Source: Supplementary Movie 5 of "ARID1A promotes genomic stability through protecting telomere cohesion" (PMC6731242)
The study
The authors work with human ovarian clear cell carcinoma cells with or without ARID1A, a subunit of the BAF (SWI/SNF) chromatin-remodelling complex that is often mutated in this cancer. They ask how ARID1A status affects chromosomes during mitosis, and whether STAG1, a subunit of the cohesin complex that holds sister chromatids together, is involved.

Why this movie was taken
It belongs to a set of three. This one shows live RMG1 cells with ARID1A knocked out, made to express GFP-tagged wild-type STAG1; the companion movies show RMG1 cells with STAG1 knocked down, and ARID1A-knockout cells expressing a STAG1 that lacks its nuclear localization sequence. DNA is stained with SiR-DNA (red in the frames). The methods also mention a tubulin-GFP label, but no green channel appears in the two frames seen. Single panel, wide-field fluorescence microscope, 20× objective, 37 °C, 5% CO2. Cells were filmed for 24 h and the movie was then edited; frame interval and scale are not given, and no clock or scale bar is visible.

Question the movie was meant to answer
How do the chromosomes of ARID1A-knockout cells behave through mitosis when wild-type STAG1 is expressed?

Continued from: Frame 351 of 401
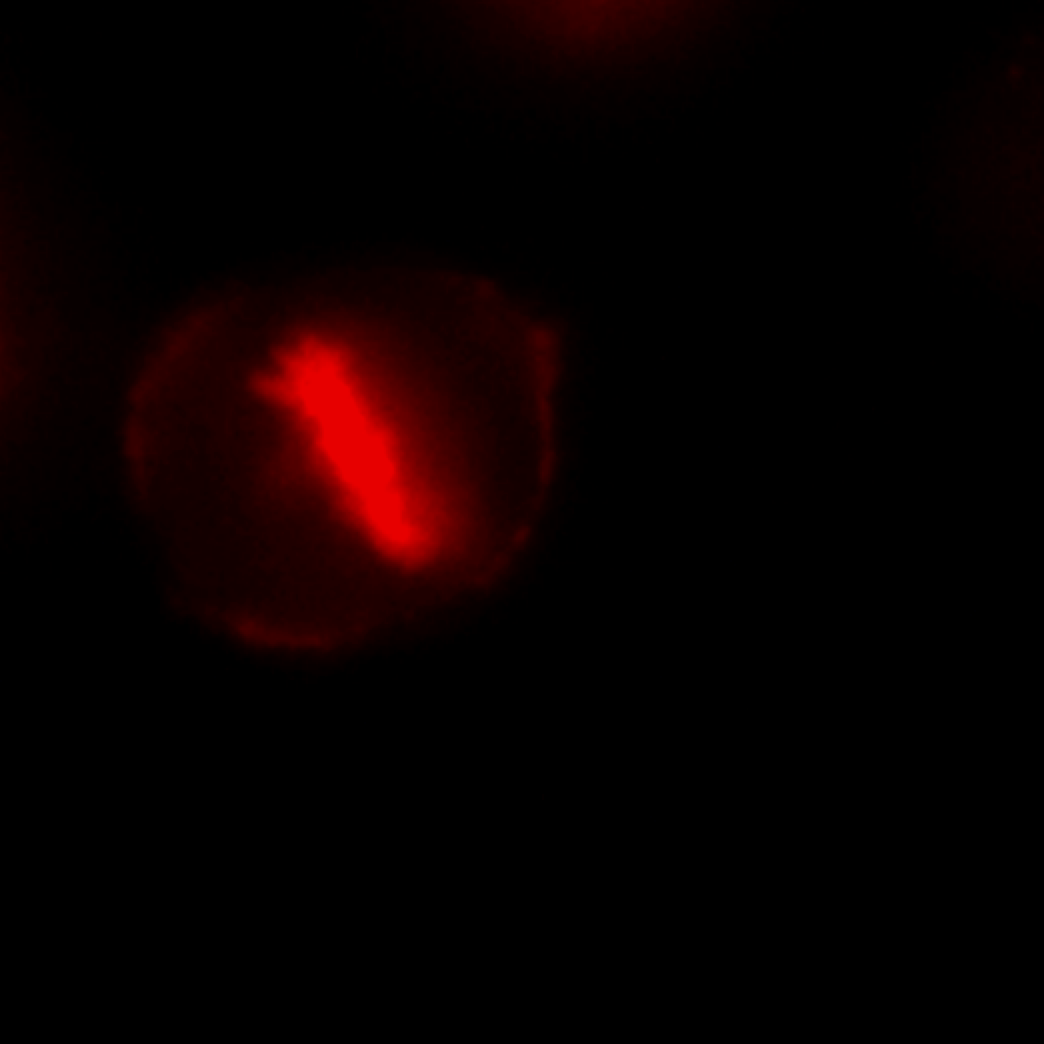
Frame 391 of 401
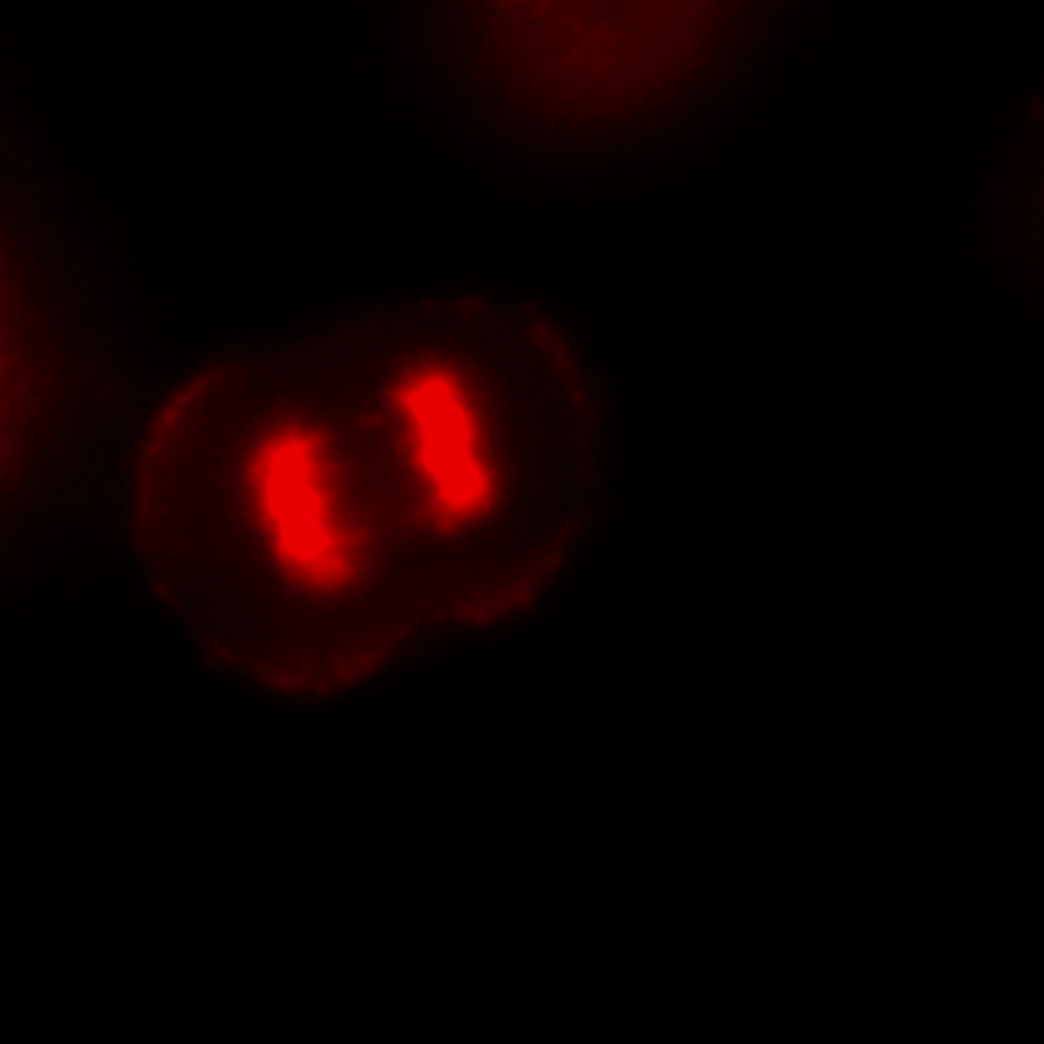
The cell has entered anaphase, so the checkpoint has been satisfied: APC/C has presumably freed separase to cut the remaining cohesin. First the spur draws into the plate, and the blurred spot off that face is no longer visible. If it was a last unaligned chromosome, its arrival at the plate would explain why anaphase follows at the next step; it could instead have left focus. The plate then turns roughly 25°, thickens and shows dark gaps, probably sisters beginning to part, though tilt could contribute. Separation is quick compared with the long metaphase, giving two SiR-DNA sets of similar size. Their arms trail inward, as expected when kinetochores lead toward the poles and spindle elongation pushes the sets apart.

The cell lengthens and its margin indents between the sets, more deeply on one side, consistent with RhoA-driven actomyosin starting a furrow.

No thick bridge spans the gap. A faint speck lies in the gap near one set, between trailing arm tips of both sets. It could be an arm, a small fragment or part of a stretched thread, and SiR-DNA would miss ultrafine bridges. The haze disperses without leaving an obvious straggler, so it was more likely out-of-focus plate than an unaligned chromosome. Largely clean segregation in this ARID1A-knockout cell fits a benefit from STAG1, but one cell cannot prove it.

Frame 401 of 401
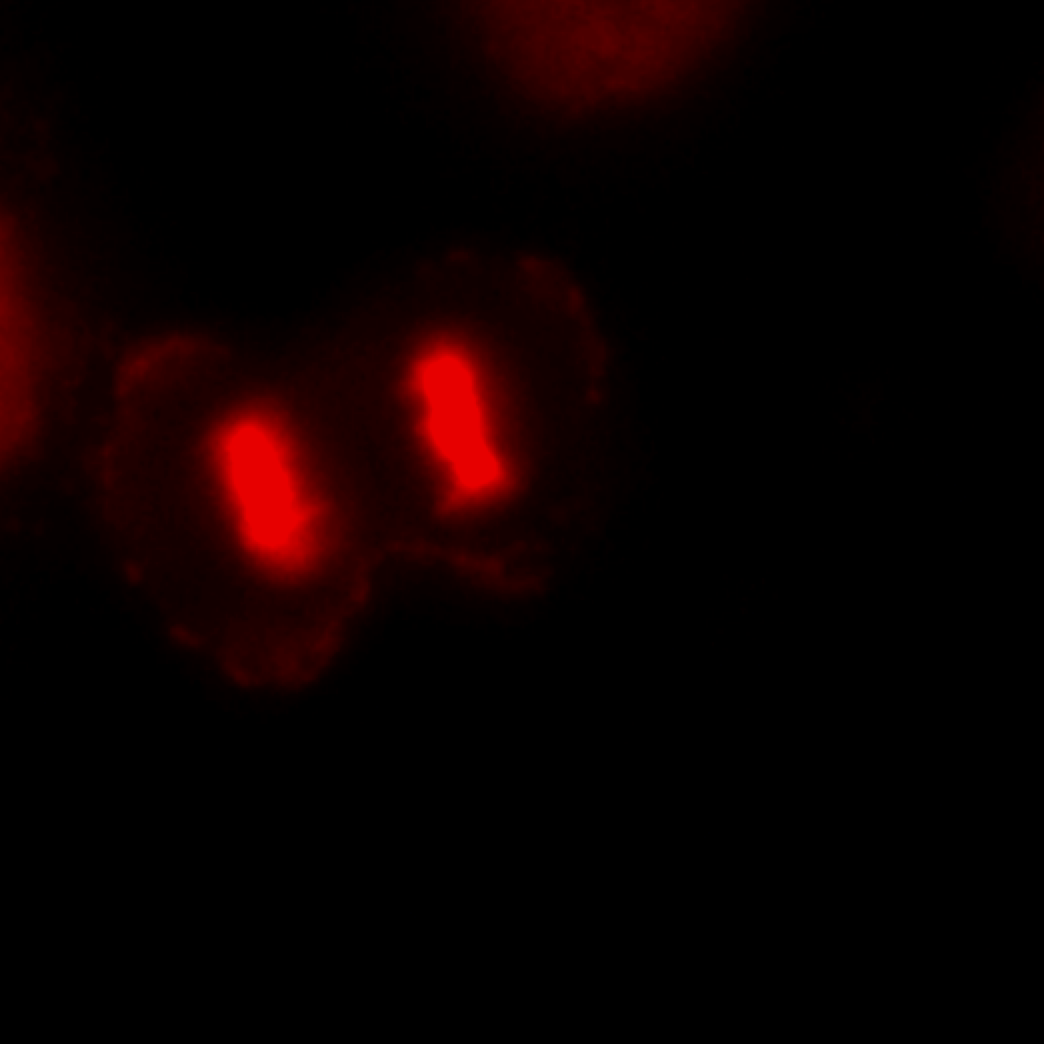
The cell moves into late anaphase and is dividing its cytoplasm. Its two SiR-DNA sets separate by about another third, while their distance from the polar margins changes little and the whole cell lengthens. That pattern favours anaphase B, in which PRC1- and KIF4A-organised midzone microtubules and kinesin-5 typically lengthen the spindle, perhaps helped by cortical dynein. The furrow deepens sharply on the side already indented, and a shallower notch shows opposite. The midzone is probably focusing RhoA and myosin II there.

Most trailing arms have drawn in, leaving short tails at matching ends of the two sets. The faint speck is gone, so it was probably a trailing arm, although it may have left focus.

No lagging chromosome or thick bridge is visible, strengthening the evidence for largely clean segregation, consistent with STAG1 supporting mitosis in this ARID1A-knockout cell. The movie ends before nuclei re-form or the daughters separate, so micronuclei and final abscission remain untested, and GFP-STAG1 was never visible.

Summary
Before mitosis, cytoskeletal forces probably turn and shift this ARID1A-knockout cell's intact nucleus, and the cell seems to migrate (frames 1–131). No clock is shown, and each recorded image is held for about ten frames, so the movie holds only 41 time points. Chromatin starts condensing by about frame 181. Paired clefts, probably dynein pulling the envelope toward two centrosomes, precede envelope breakdown shortly before frame 211.

Spindle microtubules and kinetochore motors then gather the chromosomes into a partial plate by frame 231 and a nearly complete one by 241. The plate stays unsplit through frame 371 while it remodels, turns and rocks. In human cells, cohesin holds sister chromatids against spindle pull while the checkpoint restrains APC/C and separase; the unsplit plate fits that.

The sisters begin to part by frame 381 and form two sets by 391, as expected once separase cuts the remaining cohesin. By frame 401 the sets are about 30% farther apart as the cell lengthens, favouring anaphase B, and a furrow, presumably actomyosin-driven, is deepening. SiR-DNA shows chromosomes only; the molecular steps are inferred.

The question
In this ARID1A-knockout cell, chromosomes align and then segregate largely cleanly. Frames 211–241 show congression, 241–371 a mostly aligned plate, and 391–401 two sets of similar size. No thick bridge or obvious lagging chromosome is visible; the faint speck between the sets at frame 391 is gone by 401.

The companion movies make that contrast meaningful. A knockout cell without added STAG1 stretches thick chromatin strands between its separating sets. A knockout cell given STAG1 that cannot enter the nucleus keeps stray chromosomes off the plate and shows a strand between the sets early in anaphase. A parental cell separates without a visible strand. The outcome here therefore fits nuclear STAG1 supporting segregation, but only one or a few cells are shown per condition and GFP-STAG1 is never visible. SiR-DNA under light can itself cause anaphase bridges (PMC10509460), so exposure would have to match. Haze, a saturated plate and the DNA stain could hide small stragglers, ultrafine bridges or telomere defects, and the movie ends before micronuclei could be assessed.

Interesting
First, metaphase lasts at least 13 time points, against three or four from envelope breakdown to a near-complete plate. Chromosomes or arms repeatedly flare out and regather, and faint SiR-DNA spots appear off the plate, first toward one pole (frames 241–251 and 281–291), then toward the other (311–361). The last is gone by frame 371, just before the sisters part. Unaligned chromosomes may have kept the checkpoint active; dye-bearing organelles at the poles are an alternative. The plate never scatters as in cohesion fatigue elsewhere (PMC3149067), though mild weakening cannot be excluded. The imbalance holds only if images are evenly spaced. Imaging MAD2 and paired kinetochores at known intervals, with parental and low-light controls, would test this.

Second, the plate turns and turns back by about 10° at a time, and shifts toward one margin before recentring (frames 241–351). Uneven cortical dynein pulling could do this. I am fairly confident of the motion, not the mechanism. Tubulin imaging with NuMA or LGN depletion would test it.

Third, the furrow is deeper on one side (frames 391–401). Uneven RhoA, anillin or adhesion could bias closure; in worm zygotes, anillin mediates one-sided furrowing (PMC12013513). The asymmetry is clear in this focal plane, though tilt could exaggerate it. Three-dimensional imaging of anillin and myosin II, with altered adhesion, would distinguish these.

